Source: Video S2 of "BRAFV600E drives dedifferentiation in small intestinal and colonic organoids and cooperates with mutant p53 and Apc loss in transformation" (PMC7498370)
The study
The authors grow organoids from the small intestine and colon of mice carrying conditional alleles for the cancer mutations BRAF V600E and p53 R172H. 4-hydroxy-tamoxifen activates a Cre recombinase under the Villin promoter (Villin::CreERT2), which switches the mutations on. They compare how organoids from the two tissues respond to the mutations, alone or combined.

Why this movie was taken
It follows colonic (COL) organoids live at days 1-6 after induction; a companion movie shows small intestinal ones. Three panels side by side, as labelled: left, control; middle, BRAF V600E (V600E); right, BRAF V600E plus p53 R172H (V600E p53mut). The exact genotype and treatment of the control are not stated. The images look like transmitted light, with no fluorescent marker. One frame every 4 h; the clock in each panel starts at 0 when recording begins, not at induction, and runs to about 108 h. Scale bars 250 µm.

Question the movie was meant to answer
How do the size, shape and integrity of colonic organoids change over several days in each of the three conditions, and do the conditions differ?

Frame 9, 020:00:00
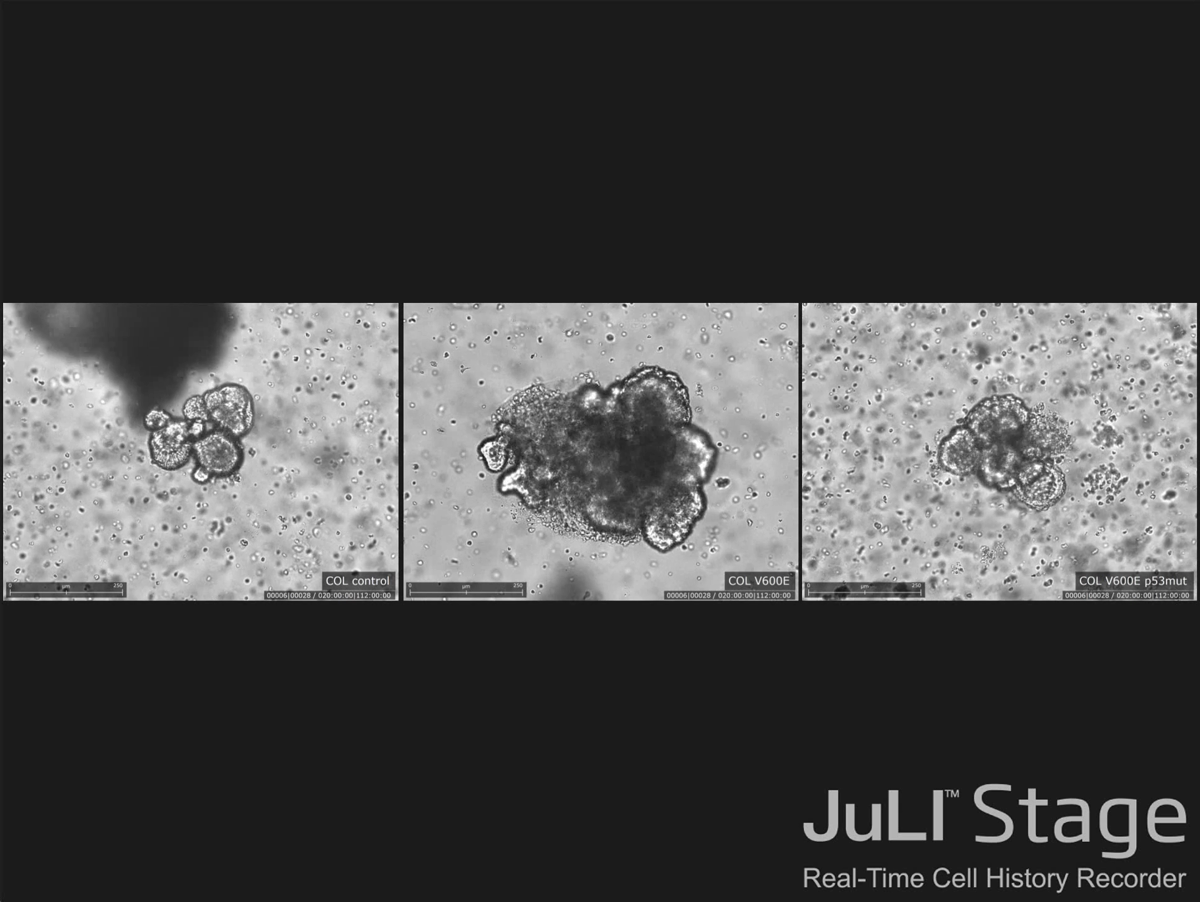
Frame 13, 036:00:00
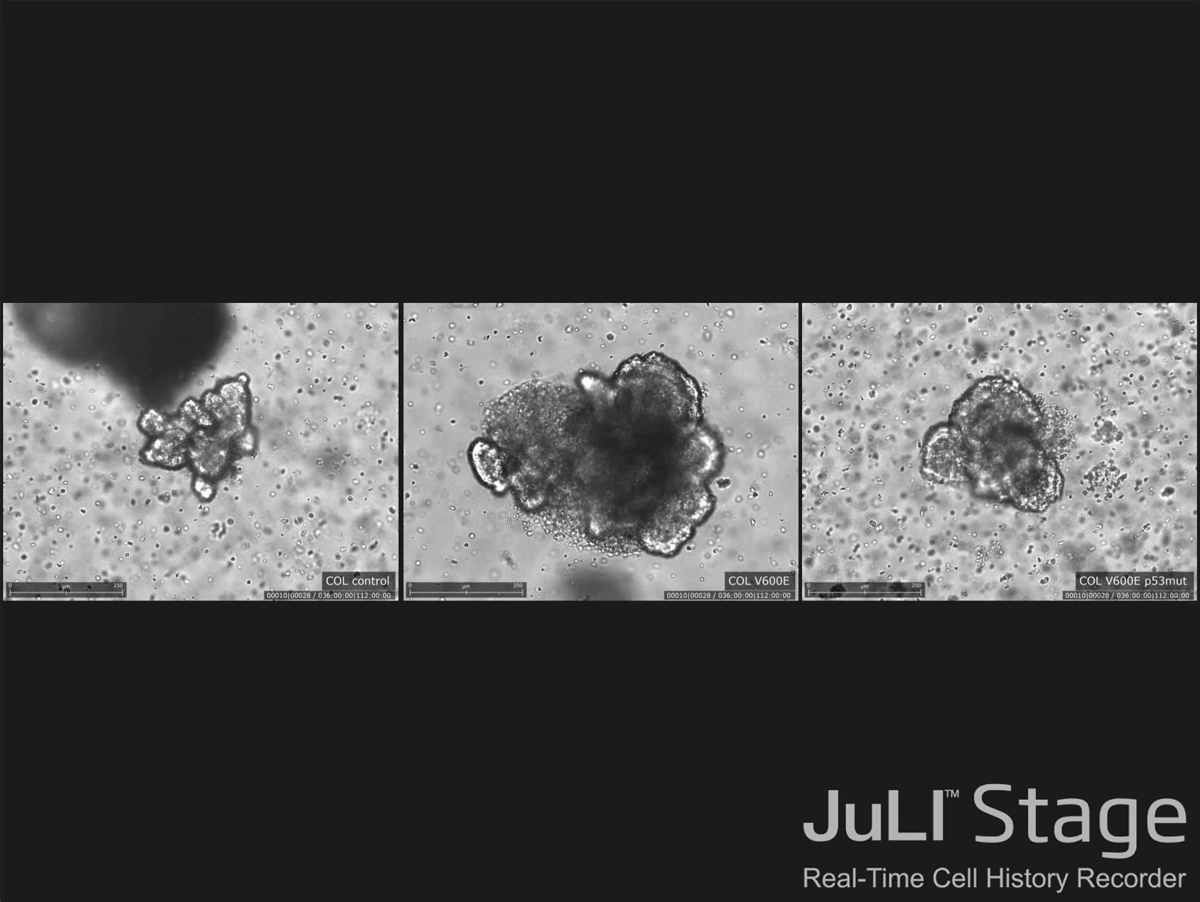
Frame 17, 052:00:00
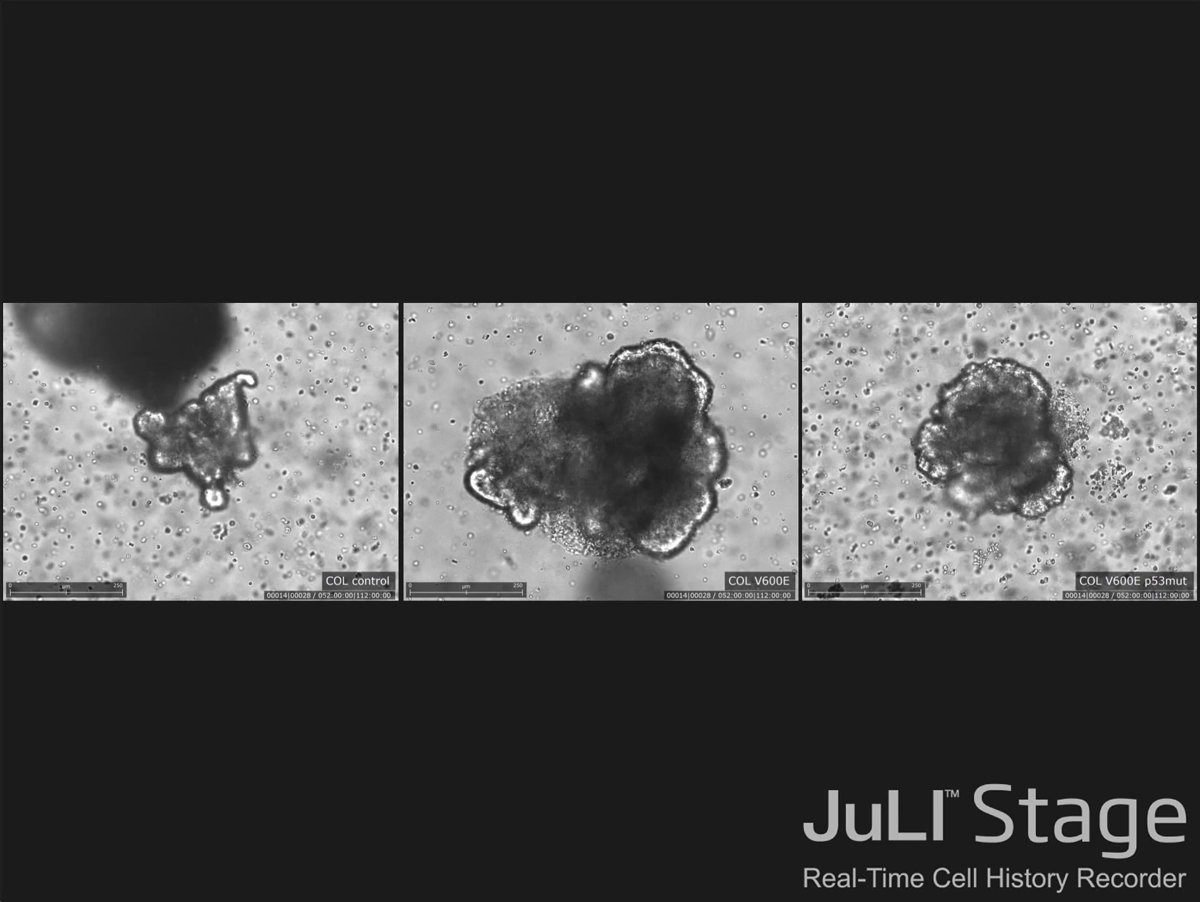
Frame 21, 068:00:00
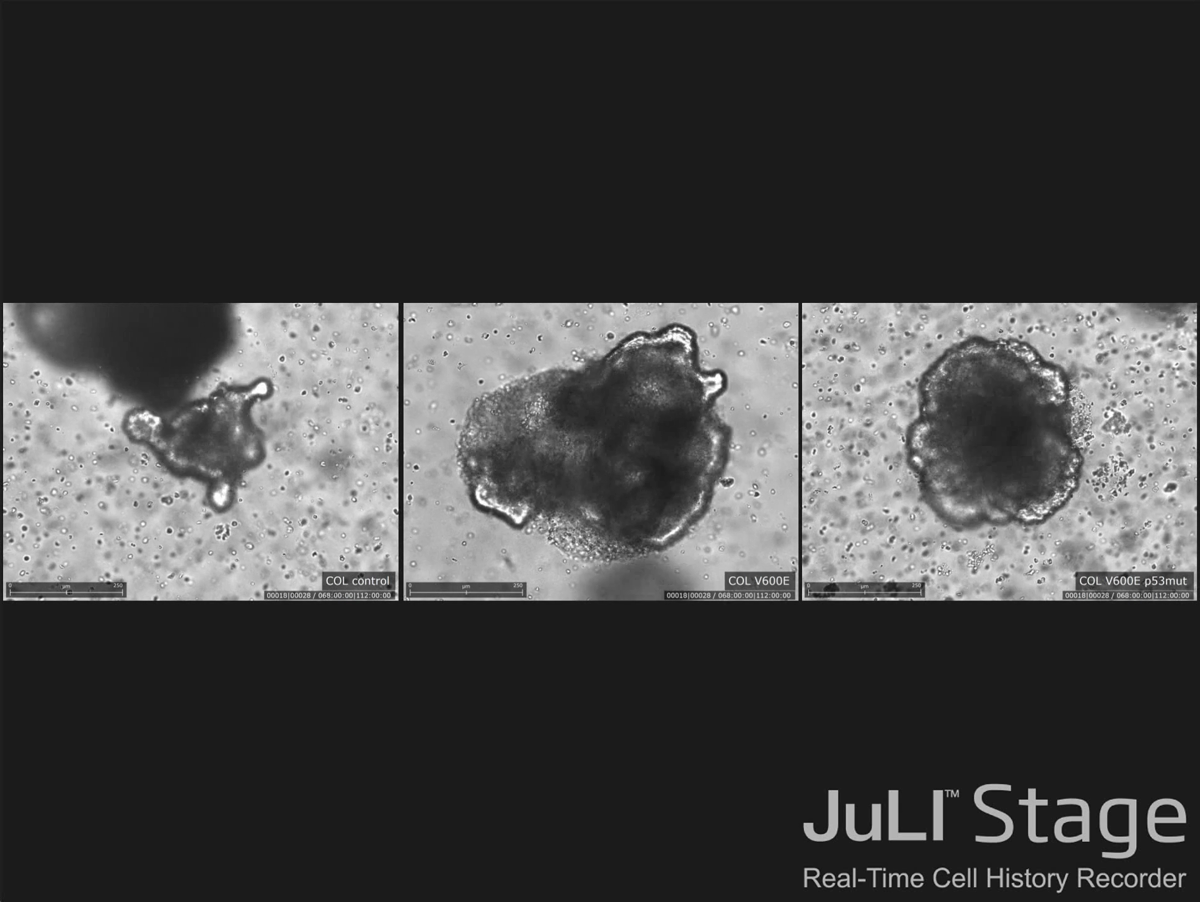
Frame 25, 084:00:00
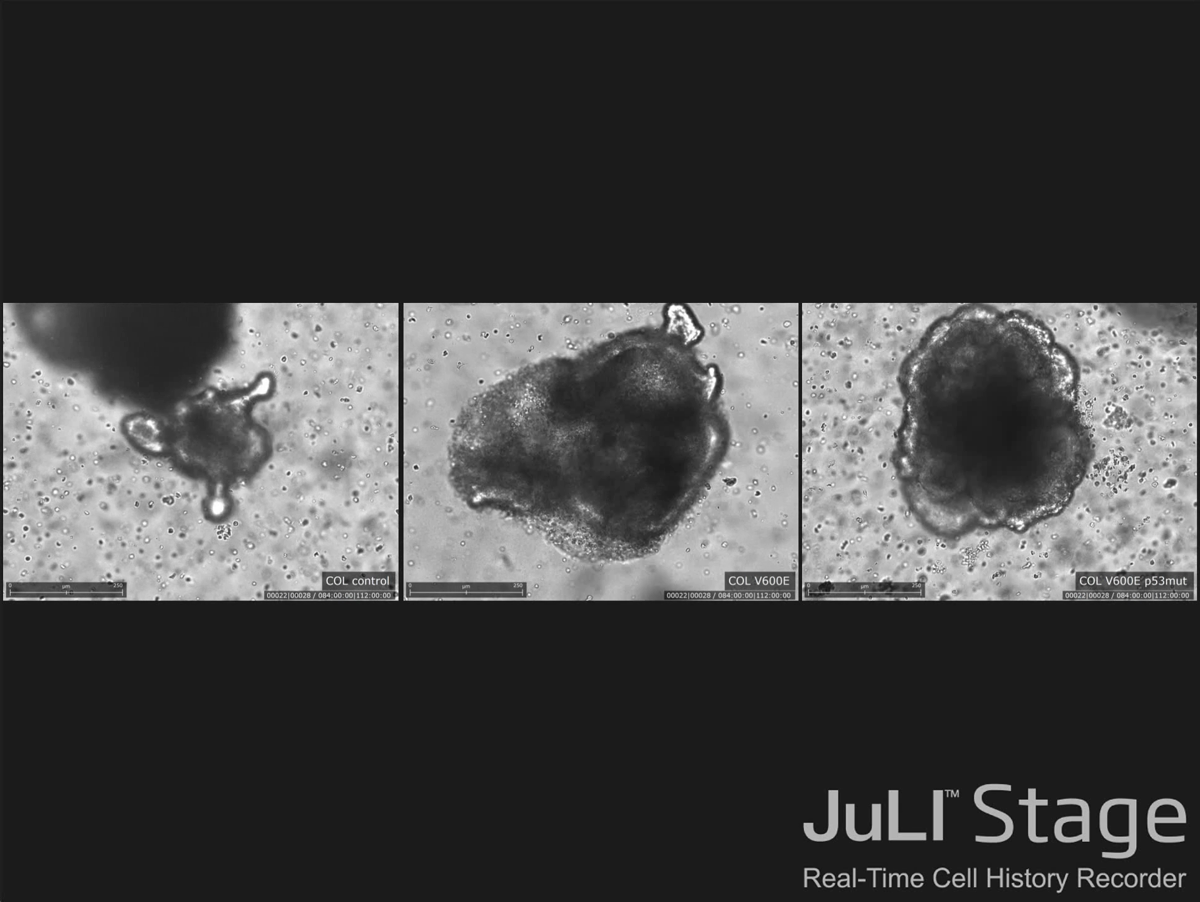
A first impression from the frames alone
The side lobe collapses within 4 h as a pale bulge becomes prominent on the neighbouring edge. Seen: between 44 and 48 h the inflated side lobe shrinks to a thick-rimmed stump. In the same interval a pale, slightly blurred bulge becomes prominent along the lower edge between this lobe and the lower lobe, and it is still there at 52 h and later. The boundary between side lobe and main body already looked faint at 44 h. Inference: the lobe's fluid may have passed into a neighbouring or shared lumen and inflated another wall, which would be a lumen-fusion event rather than a rupture into the gel. Caveat: the bulge is out of focus and could be existing epithelium tilted into view by the collapse.

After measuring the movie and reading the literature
A side lobe deflates; the neighbouring bulge already existed
In one colon organoid carrying two cancer mutations, a swollen side lobe shrank by about a third between two pictures taken 4 hours apart, but the bulge beside it was already there at least 8 hours earlier and grew only slightly faster at that moment, so the movie does not show that the lobe's fluid was pushed into it.

This is one event in one organoid, and the decisive tests, a lumen dye and a 3D stack at minute intervals, cannot be run on it. The double-mutant colonic organoid begins as a cluster of lobes and rounds up into one mass over about two days. Between 44 and 48 h a swollen, thin-walled side lobe collapses; the first reader saw a neighbouring bulge become prominent at the same time and suggested it took up the fluid.

The collapse is real. After registering on static debris, the side sector grows from 12,052 to 17,420 um2 between 32 and 44 h, then drops to 14,600. Beyond the line between its notches the lobe loses a third of its area, 14,816 to 9,858 um2, several times the tracing uncertainty. Its rim retreats about 29 um and looks thicker, as expected when a stretched epithelium is released. It does not re-inflate separately; the body grows past it.

The bulge is not new. Its rounded dark rim and pale core are visible at 36, 40 and 44 h, and the core slides steadily outward from 40 to 56 h. In the sector free of the lobe it gains 660, 591 and 948 um2 before, 1,080 during the collapse, and 623 and 369 after. Against my reading, the collapse interval is the largest of that series, a small nub appears, the core brightens, and all four narrower sectors exceed their earlier gains. But the excess, about 290 um2, is small beside the 4,958 um2 the lobe lost. Growth along the optical axis could be missed. I therefore put transfer of most of the fluid into this bulge at about 20%.

The fluid's destination is untested. Drainage into the main lumen fits the loss of the upper part of the boundary, although the lower part does not show it, and the lobe is too small for its volume to show in the body's outline. Leakage into the gel fits the bright clump outside the lobe at 48 h and the paper's evidence that BRAF V600E organoids seal poorly; there is no spill such as the open rupture in Video S1, but clear fluid leaves no trace. No measured repeat was found in the 2 other movies; Video S3 has a loose resemblance by eye.

The source passages and figures examined describe expansion then disintegration, not single lobes. Sudden collapse and lumen joining are documented in other epithelial organoids (PMC7903752; PMC12238380). What remains new is only one more case in a colonic mutant, of low interest.

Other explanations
A. Fluid passed to the shared main lumen (mouth widened or septum opened). For: upper part of the dark boundary vanishes across the collapse (49 to 12 grey levels); no large cell spill. Against: the lower strip does not show it (31 to 22); no other body sector gains extra (top +2,299 against +2,519, +2,570 before and +2,879 after; total +2,576, the smallest gain since 28 h). The lobe is only a few percent of the body by a rough sphere estimate (inference), so this test has little power. About 40%.
B. Leak through the wall into the gel. For: a bright clump lies outside the lobe's lower rim at 48 h, with granules at 52 h; the paper reports poor sealing in BRAF V600E organoids. Against: halo texture unchanged (17.9, 16.6, 18.4 at 44, 48, 52 h); no spill like the rupture in Video S1. A clear-fluid leak would be invisible. About 35%.
C. Fluid drove the neighbouring bulge specifically (first reader). For: largest gain of the series, nub and brighter core at 48 h. Against: earlier presence, extra gain small. About 20%.
D. Lobe only rotated or was pushed out of plane. Against: its rim stays in focus and thickens at 48 h. About 5%.
E. Drift, splice or display artefact: rejected; frames 1-4 are one repeated still, but 15-17 are distinct and consecutive with static debris.

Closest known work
Nearest: PMC7903752 (passages opened): pancreas and cholangiocarcinoma organoids inflate and suddenly collapse; touching organoids open a passage between lumens. Same: abrupt deflation, and lumen joining as a mechanism. Differs: whole organoids, light sheet, other tissue. Left as new: only that one lobe of one BRAF V600E p53 R172H colonic organoid does it.
PMC12238380 (passages opened): multiple lumens fuse to one, pressure-driven in MDCK and pancreatic spheres. Differs: 3D fluorescence, other tissue.
PMC11999871 (passages opened): lumen volume controls bulged or budded crypts in intestinal organoids. Differs: no single-lobe collapse in the passages read.
PMC12807866 (abstract only): permeability lowers lumen pressure in pancreatic organoids. Not opened.
PMC7498370 (source, passages opened): impaired sealing and disintegration.

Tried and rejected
Threshold/texture segmentation spilled into debris and was discarded; replaced by dynamic-programming edge tracing with visual overlay, whose total area includes part of the granular patch. The fixed-chord lobe area was confounded by body growth. The widest bulge sector was confounded by the lobe corner, so the 100-125 deg sector is used instead. Spot tracking failed at frames 12-13. Halo test for leakage negative but blind to clear fluid. Septum depth noisy and disagreeing between strips. Eight literature searches found no lobe-to-neighbour transfer in colonic organoids.

